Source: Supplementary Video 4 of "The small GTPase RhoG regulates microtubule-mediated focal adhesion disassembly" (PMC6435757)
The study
The authors stably silence RhoG, a Rho GTPase related to Rac, with shRNA in human SUM159 breast cancer cells and compare them with cells carrying a non-targeting shRNA, looking at focal adhesions (the contacts between cell and substrate), the cytoskeleton and the cell edge.

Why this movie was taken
It is the RhoG knockdown member of a pair; Video 3 is the control. The legend's heading says RhoG KD, although its text says "CTRL cells", apparently a copying slip. A single cell expresses GFP-paxillin (green), which marks focal adhesions. Single panel, confocal, live, glass-bottom dish; any coating is not stated for this movie. One frame every 10 s, 386 frames; the printed clock (min:sec) runs from 00:00 to 64:10. Scale bar 10 µm.

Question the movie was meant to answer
In a cell lacking RhoG, how does the cell edge behave over about an hour, and how long do individual adhesions last?

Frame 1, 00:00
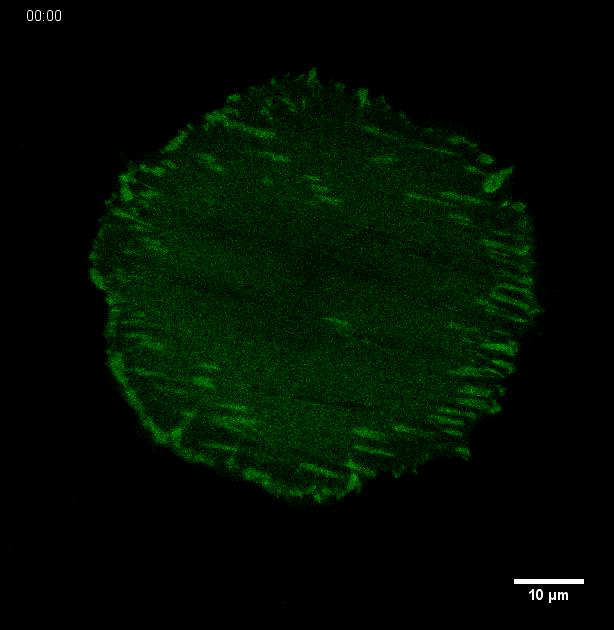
Focal adhesions anchor this SUM159 cell to the dish: integrins grip the substrate outside, and talin, vinculin and paxillin couple them to actin inside. In migrating cells generally, Rac-driven actin polymerization pushes out lamellipodia and seeds small adhesions under them. Most of these dissolve within minutes, while those loaded by myosin II through stress fibres elongate and persist. RhoG can activate Rac through ELMO and DOCK proteins (PMC11267001), so silencing it might alter protrusion, adhesion turnover or both. GFP-paxillin will report when each adhesion assembles and disassembles, and its cytoplasmic pool outlines the cell edge.

The cell begins well spread and nearly round, about 62 µm across, with no obvious front or rear. Adhesions crowd the whole margin, and many are several micrometres long, as expected of mature, load-bearing sites. Those on the two flanks and several deeper inside share one axis, and faint paxillin-poor streaks run the same way, probably stress fibres spanning the cell. Along one lower flank, paxillin instead forms an almost continuous band parallel to the edge. Elsewhere the margin bows inward between adhesions, suggesting contractile tension held at anchored points. One frame cannot show whether any edge is advancing or how long adhesions last.

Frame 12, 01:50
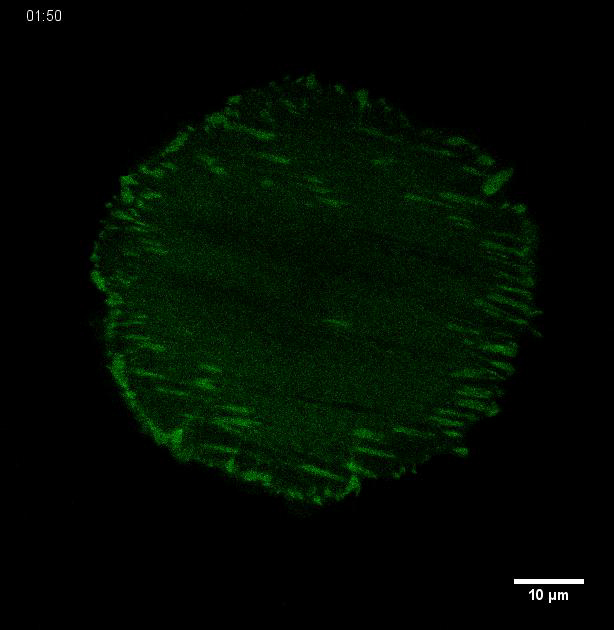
The cell is holding its grip: nearly every large adhesion, on both flanks and deeper inside, is still in place after 110 s with little change in length or orientation. The deep adhesions stay aligned with the paxillin-poor streaks, which fits steady stress-fibre tension, though actin and force are not measured here. Two minutes is too short to call these adhesions unusually long-lived, because mature adhesions commonly last longer than this.

The remodelling is local. At the lower-left corner, an oblique arm reaching inward from the marginal band fades while paxillin remains concentrated in a compact patch at its base, suggesting partial disassembly or reshaping of that site. On the right flank, the edge creeps out by under 1 µm in places and a small paxillin tip appears there, probably a limited protrusion gaining a contact. At 01:40-01:50 a faint bulge also shows beyond the bottom margin, probably a brief ruffle. No broad lamellipodium forms. The cytoplasmic signal flickers by up to about a quarter from one frame to the next, so its dimness at 01:50 reports neither bleaching nor paxillin moving into adhesions.

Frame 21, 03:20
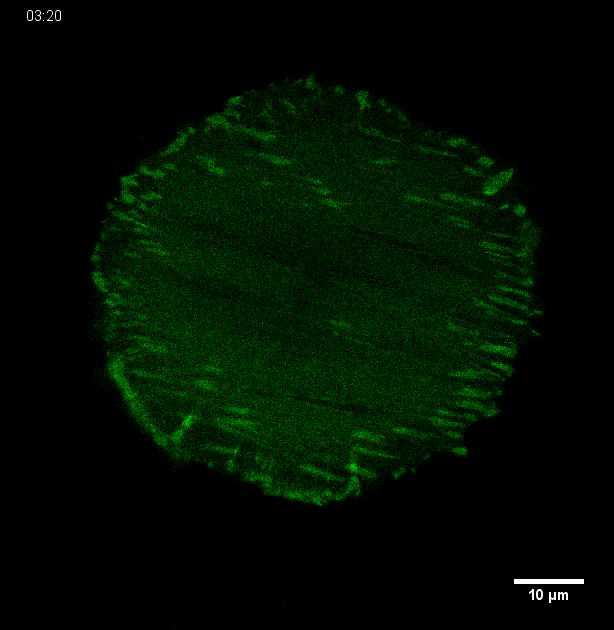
The cell rebuilds its contacts along the lower margin while its large adhesions hold. At the lower-left corner, paxillin returns to the oblique arm within about 20-30 s (02:10 to 02:40), brightening most a little inward of the compact patch, as the outermost corner dims. The arm is then a narrow line roughly 3 µm long. The earlier fading of this arm was therefore a brief reshaping, not the start of its loss. Loading by an actin bundle under tension could explain this, as could inward flow of paxillin-carrying actin; actin would have to be imaged to decide.

Along the bottom margin, separate paxillin patches give way to a broader, more continuous rim, probably new small contacts under a limited ruffle or protrusion, with little net advance. The elongated adhesions behind the lower-left flank stay in place, and the isolated central one keeps its paxillin. Turnover is thus uneven: it is confined to the margin while interior and right-flank adhesions persist, and still no broad lamellipodium forms.

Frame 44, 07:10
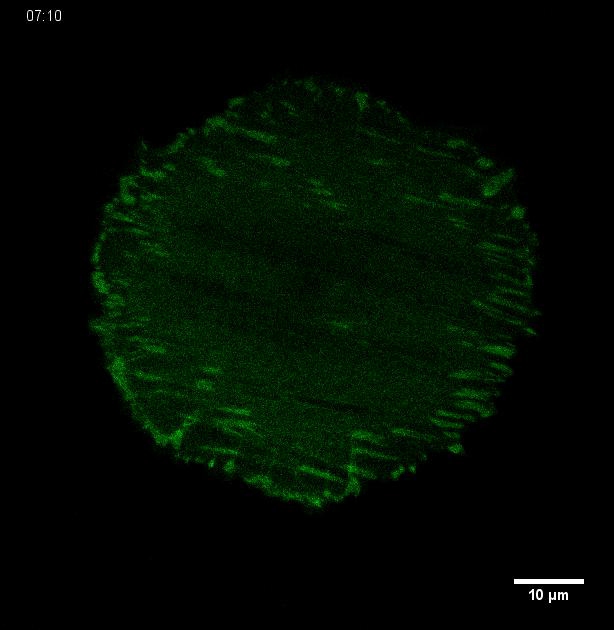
The cell is sorting new edge contacts into discrete adhesions while its larger ones hold. Between the lower-left corner and the bottom, the diffuse paxillin rim resolves over the first two minutes or so into compact spots that are still there at the end. This fits nascent contacts either maturing or dissolving once a brief ruffle settles, and the edge gains almost no ground. On the upper right flank, a faint bulge of cytoplasm thins and leaves small spots, probably another short-lived protrusion. Fine spikes appear on the left side, either tiny protrusions or retraction fibres.

The oblique arm at the lower-left corner shifts again. Over 02:40-04:30 its brightest point moves inward by about 1 µm, and by about 06:00 the arm has dimmed while paxillin stays at the base, so this contact is being repeatedly remodelled. The central adhesion keeps a steady amount of paxillin. Most large adhesions have now lasted at least seven minutes, but without the control this cannot be attributed to RhoG loss.

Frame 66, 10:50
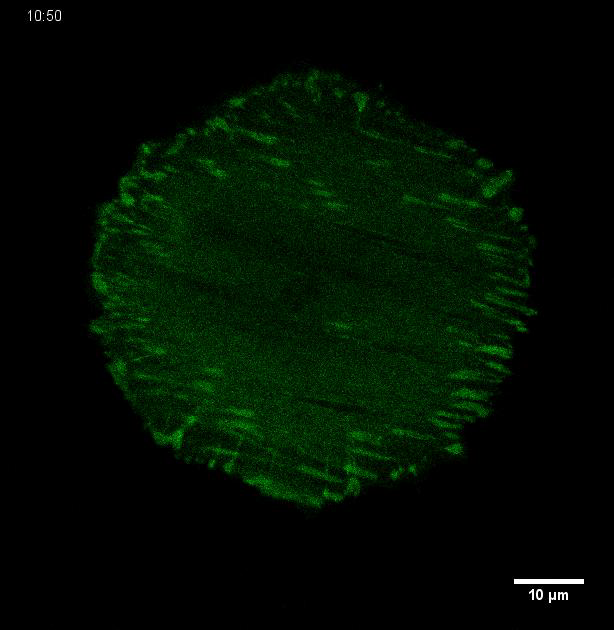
The cell is dismantling the paxillin band along its lower-left flank, and that edge gives way only slightly, by about 0.5 µm. From about 08:20 the stretch between the mid-flank patch and the corner thins progressively, leaving only faint remnants by 10:50, while neighbouring elongated adhesions remain. Focus or bleaching alone would not explain so selective a loss. Low tension on this edge-parallel contact could explain its disassembly, but force is not measured here.

At the corner, a second pulse of paxillin brightens the oblique arm near its base at about 07:30-08:10, then shifts inward and weakens, about five minutes after the first. Its dimming at 07:10 was therefore again reversible. Perhaps an actin bundle now loads the arm rather than the band, or inward actin flow carries paxillin along it.

At the top, the edge gains roughly 1 µm and carries small paxillin spots, and the bottom rim becomes diffuse again, probably another small ruffle or protrusion. These movements stay local, with no dominant front. Most large flank adhesions and the deeper ones now exceed ten minutes, so turnover is concentrated at the margin.

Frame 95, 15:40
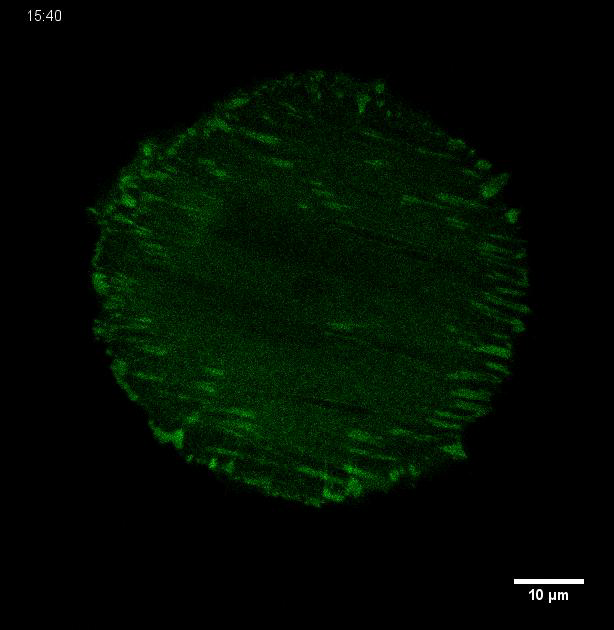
The cell pushes out a small protrusion on its upper left flank and anchors it. At about 12:30 a faint cytoplasmic bulge spreads roughly 1-2 µm beyond the margin, and by 13:20 a paxillin spot marks its tip. That spot remains at 15:40, over two minutes later, so this contact outlasted the initial push. Just below, the edge bows inward with a thin paxillin rim, probably held under tension between the new tip and the mid-flank patch.

Elsewhere the cell gives ground or prunes contacts. The diffuse bottom rim thins to small spots, supporting a transient ruffle, and parts of the upper right flank draw in by about 1 µm or less. Where the lower-left band was dismantled, the edge recedes by roughly another 0.5 µm, as if fewer contacts now hold it. At the lower-left corner, a third paxillin pulse crosses the oblique arm at about 12:10-13:30, moving inward by about 1 µm; by 15:40 the arm has dimmed in its middle, separating base from inner end.

Most large adhesions, including the central one, have now persisted for 15 minutes. Small gains and losses coexist, and still no dominant front emerges.

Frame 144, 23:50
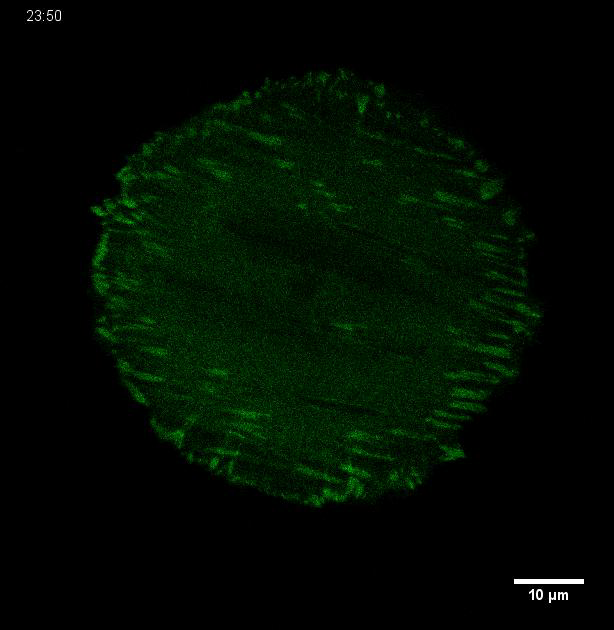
The cell is reinforcing the protrusion it anchored on its upper left flank. The tip contact from 13:20 has now lasted more than ten minutes, and by 19:40 narrow adhesions behind it brighten and lengthen inward, then partly fade by 23:50. On the inward-bowed edge below, the thin paxillin rim thickens into a band several micrometres long, probably because tension along a peripheral actin bundle recruits paxillin there.

Above this site, small paxillin spots line a margin that has filled in outward, while an older patch behind it fades, consistent with new contacts replacing old ones. The right flank extends an adhesion-bearing tip by 1-2 µm that is still there at the end. Just above, on the upper right, the large contacts lose their outer ends as the edge draws in. The lower-left corner contact weakens, and the edge beside it, stripped of its band earlier, has drawn in by about 1.5 µm since 07:10.

Most deep and flank adhesions, including the central one, persist at nearly 24 minutes, but they are not fixed. Since the start, those on the left side have crept about 1 µm inward and those on the right about 1 µm the opposite way, so stage drift cannot explain it. Stress-fibre contraction slowly drawing the adhesions inward is a likely cause. Gains and losses remain local, so the cell stays round and unpolarized.

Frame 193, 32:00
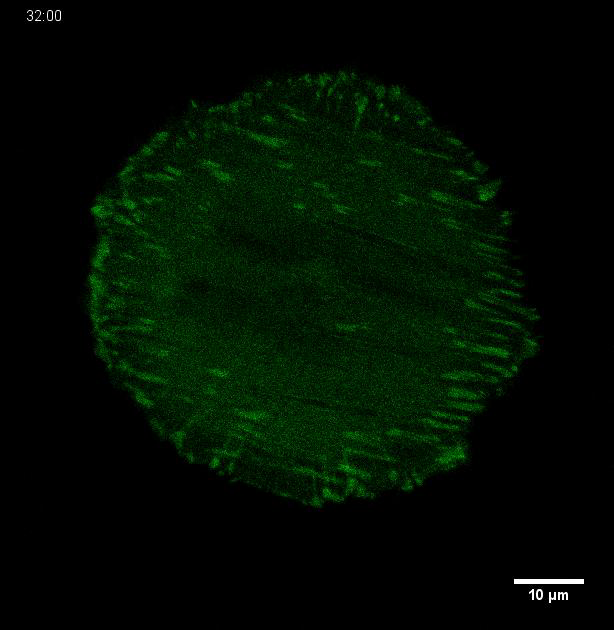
The cell pushes out and anchors a modest protrusion just right of its top, while it gives up ground on the right flank. From about 25:10 to 28:00 a faint cytoplasmic bulge fills the margin right of the top by roughly 1-2 µm, and by 32:00 it carries small paxillin spots. Behind it, an older wedge-shaped adhesion strengthens a thin inward tail that was already faintly present by about 18:00, probably as paxillin assembles along an actin bundle under tension. At the upper left, a tiny paxillin-tipped spike appears at about 30:40.

On the left flank, the cell consolidates its contacts: the cluster at the anchored tip condenses into a compact patch while its inner adhesions weaken, and the band below extends into a nearly continuous edge-parallel rim. The persistent right-hand tip gains a little more, whereas the margin above it withdraws by about 2 µm, mostly after 29:00, and loses a small outer contact.

Many deep adhesions, including the central one, have lasted 32 minutes, but one of a stacked pair behind the lower-left flank has lost about a third of its paxillin signal while its partner is unchanged. Such selective fading is probably slow disassembly, not bleaching or focus.

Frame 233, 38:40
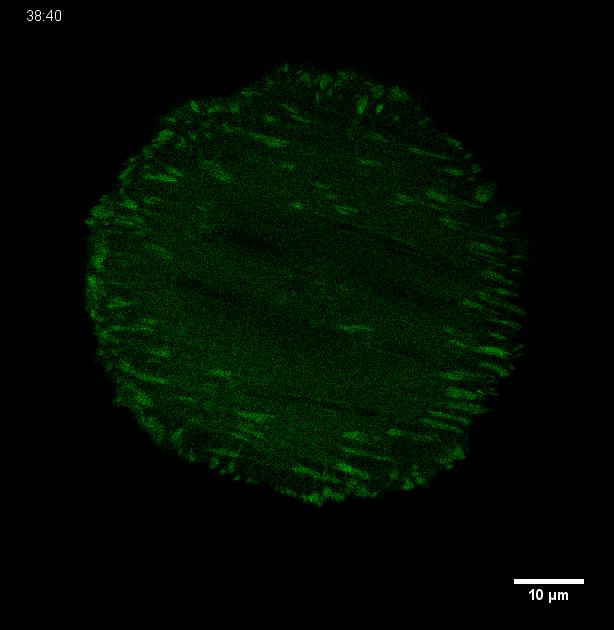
The cell redistributes its edge on both flanks. The right-hand tip that had held since 23:50 recedes gradually by nearly 3 µm and its outermost paxillin spots disappear, while the elongated adhesions behind it remain, so retraction probably stops at contacts better able to bear tension. Just above, the margin does the reverse: after withdrawing about 1 µm more, it pushes out by almost 2 µm between about 37:10 and 38:20, one of the fastest advances so far. This cell can therefore still drive a quick, lamellipodium-like protrusion, although how far RhoG was depleted in it is unknown.

On the lower-left flank, where the marginal band was dismantled earlier, a faint bulge reaches out by 35:20, partly pulls back by 37:00, and advances again by 38:40, now with broad paxillin patches. Adhesions can thus assemble again where they were lost. The margin just left of the top also gains small spots, and the wedge-shaped adhesion nearby keeps its inward tail, though dimmer.

Beneath the cell centre, far from any edge, several small paxillin streaks become distinct from about 33:00 and stay. The steady brightness of the central adhesion beside them argues against refocusing, so they are probably new adhesions, perhaps on existing stress fibres. The fading adhesion behind the lower-left flank is almost gone by 38:40. Many other deep ones are now over 38 minutes old, and the cell still has no dominant front.

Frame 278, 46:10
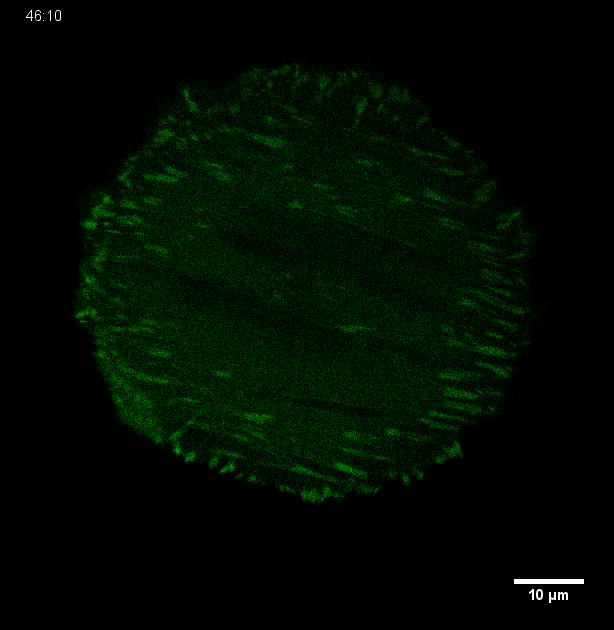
The cell is spreading its lower-left flank further while the discrete contacts there lose definition. The paxillin patches seen at 38:40 blend into a broad, diffuse zone by about 42:20, and it persists to 46:10 behind a smooth, rounded edge. This could be cytoplasmic paxillin in a thicker ruffle or many unresolved nascent adhesions, so it does not show that adhesion has strengthened. At the adjoining corner, after almost half an hour with little signal, the oblique arm and a thin streak beside it flash up at about 43:20-44:20; the arm's bright part shifts slightly inward, then leaves a faint line, perhaps following a brief pull or flow along actin bundles.

The right-flank margin that pushed out at 37:10-38:20 holds and gains about another 1 µm, carrying small contacts. On the left flank, a tip advances by 1-2 µm and holds a paxillin contact from about 42:20 onward, while the edge-parallel band above it breaks into patches, probably as local protrusion reorganizes its load. At the upper left, the contact on the small spike elongates to about 3 µm, and one at the upper right also lengthens; both persist, consistent with maturation under tension.

The small adhesions beneath the cell centre remain, now as several separate streaks. The central adhesion and many deeper ones exceed 46 minutes, and protrusion remains scattered.

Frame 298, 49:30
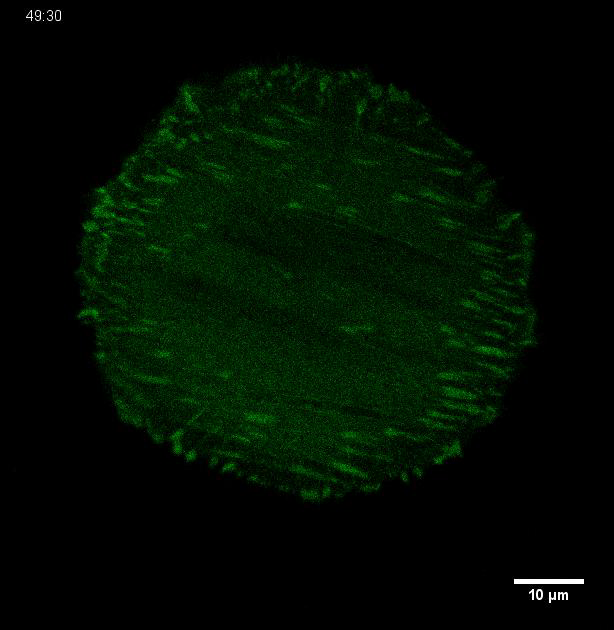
The cell is resolving its lower-left protrusion into a sparser set of contacts. The broad paxillin zone there thins progressively over about three minutes, leaving small patches along the rim, while the edge holds nearly the same position and the elongated adhesions behind it persist. This selective loss fits a thick ruffle flattening or nascent contacts turning over; it argues against the zone having been a large, stable adhesion. At the adjoining corner, the oblique arm remains only as a thin inward line from its compact base.

On the right flank, a faint cytoplasmic bulge gains thin, edge-parallel paxillin rims by 49:30, probably new contacts under a small protrusion up to about 1 µm deep. On the left flank, a similar faint margin lies outside a curved paxillin band, suggesting that the edge has moved slightly beyond its older contacts.

The central adhesion and many deeper ones now exceed 49 minutes. Those on opposite sides have crept roughly 1.5-3 µm toward one another since the start, so this long-lived core slides slowly under a restless margin that has established no front.

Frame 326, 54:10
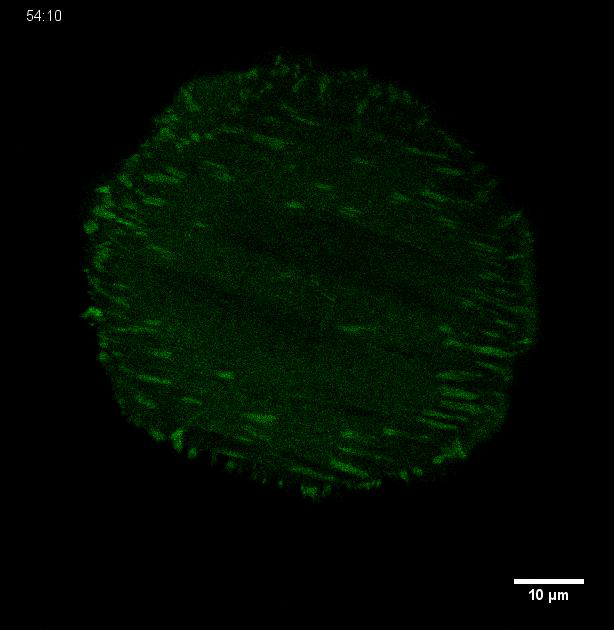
The cell keeps spreading on its right side while drawing in slightly on the left. On the right flank, the edge-parallel paxillin rims seen at 49:30 join into one continuous rim that brightens by about a fifth relative to the cytoplasm, and the edge gains about 0.5 µm. At the lower right, the margin moves out by about 1-2 µm beyond the elongated adhesions and gains a similar rim. These rims could be rows of unresolved nascent contacts or a thickened leading edge. On the left flank, the faint outer margin withdraws by roughly 1 µm and the curved band behind it condenses into compact patches, suggesting that retraction stops at established contacts.

At the upper left, diffuse paxillin fills the notch between the top and the spike contact that has held since about 30:40, so that anchored contact now forms the corner of the advancing margin.

Behind the lower-left rim, a short adhesion becomes distinct at about 51:50 and persists to 54:10. It probably assembled or matured under tension, since it roughly follows the cell's main axis. Beneath the cell centre, the leftmost of the small adhesions also brightens, consistent with growth far from any edge. The central adhesion has now lasted over 54 minutes, and no front has emerged.

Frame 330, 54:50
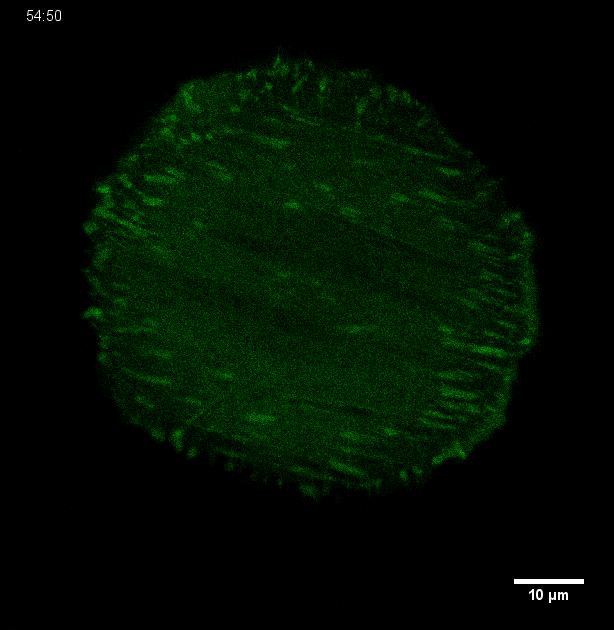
The cell's adhesion system holds steady over these 40 seconds. The central adhesion and nearly all the flank and deeper contacts keep their position and orientation, still aligned with the paxillin-poor streaks that probably mark stress fibres. Contacts look fainter at 54:50 only because the cytoplasmic signal around them has risen by about a fifth or more within 10-20 s; their own signal above those surroundings is unchanged. The cell is therefore not releasing paxillin from its adhesions, and the rise matches the frame-to-frame flicker seen throughout, probably from focus or illumination.

The thin, edge-parallel paxillin rim along the right flank continues, and the one at the lower right brightens a little further, with almost no change in edge position (under 0.2 µm). Their persistence through the interval fits a slowly spreading margin better than a single ruffle, although unresolved new contacts and a thickened edge still cannot be told apart. A faint oblique line still reaches inward from the lower-left corner's compact base.

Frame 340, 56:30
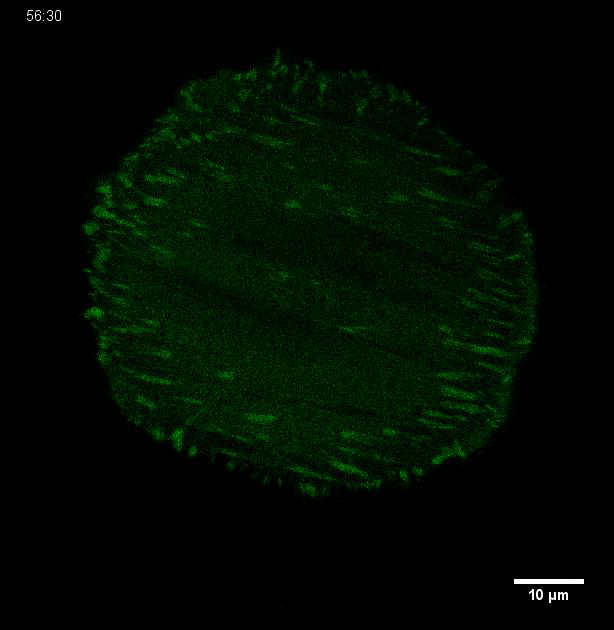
The cell keeps its internal grip almost unchanged while its right side consolidates a new margin. The cytoplasmic signal drops back within 10 s of 54:50, and the flank and deeper adhesions stand out again in the same places and orientations. The central adhesion is now over 56 minutes old.

On the right flank, the edge-parallel paxillin rim persists, now seven minutes after it appeared, and the edge holds to within about 0.2 µm. At the lower right, the rim brightens by about a tenth relative to the cytoplasm. This fits contacts being added along a slowly spreading edge, or a thickened, actin-rich margin retaining paxillin; a transient ruffle is now less likely.

The left-flank tip keeps its compact contact. The small adhesion left of the cell centre is about twice as strong as it was at 49:30. At the lower-left corner, the oblique arm remains a faint line from a persistent base.

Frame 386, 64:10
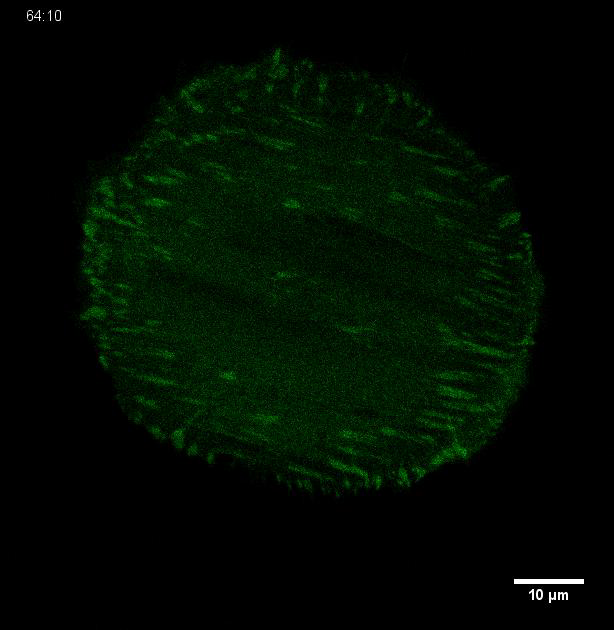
The cell ends the hour by spreading its lower right flank. The margin there advances gradually by up to about 1.5 µm, filling the inward notch below the right-flank contact, while the elongated adhesions behind it stay in place. The new zone holds diffuse paxillin, probably a ruffle or unresolved nascent contacts. It is bordered by the edge-parallel rim, which on the right flank has now lasted over 14 minutes. At its lower end, the existing marginal contact thickens and grows a short inward arm by 64:10, perhaps along an actin bundle taking up load.

On the upper right, an oblique contact about 3 µm long becomes distinct and persists, consistent with maturation under tension. The left flank gains roughly 1 µm, and the diffuse bottom rim resolves into small spots. The small adhesions beneath the cell centre remain.

The central adhesion, though faint, and many deeper contacts span the full 64 minutes, so their true lifetimes are longer than the movie can measure. The edge remodelled mostly in 1-2 µm steps and the cell spread by about 7% in area without polarizing; whether RhoG loss slowed turnover or limited protrusion needs the control.

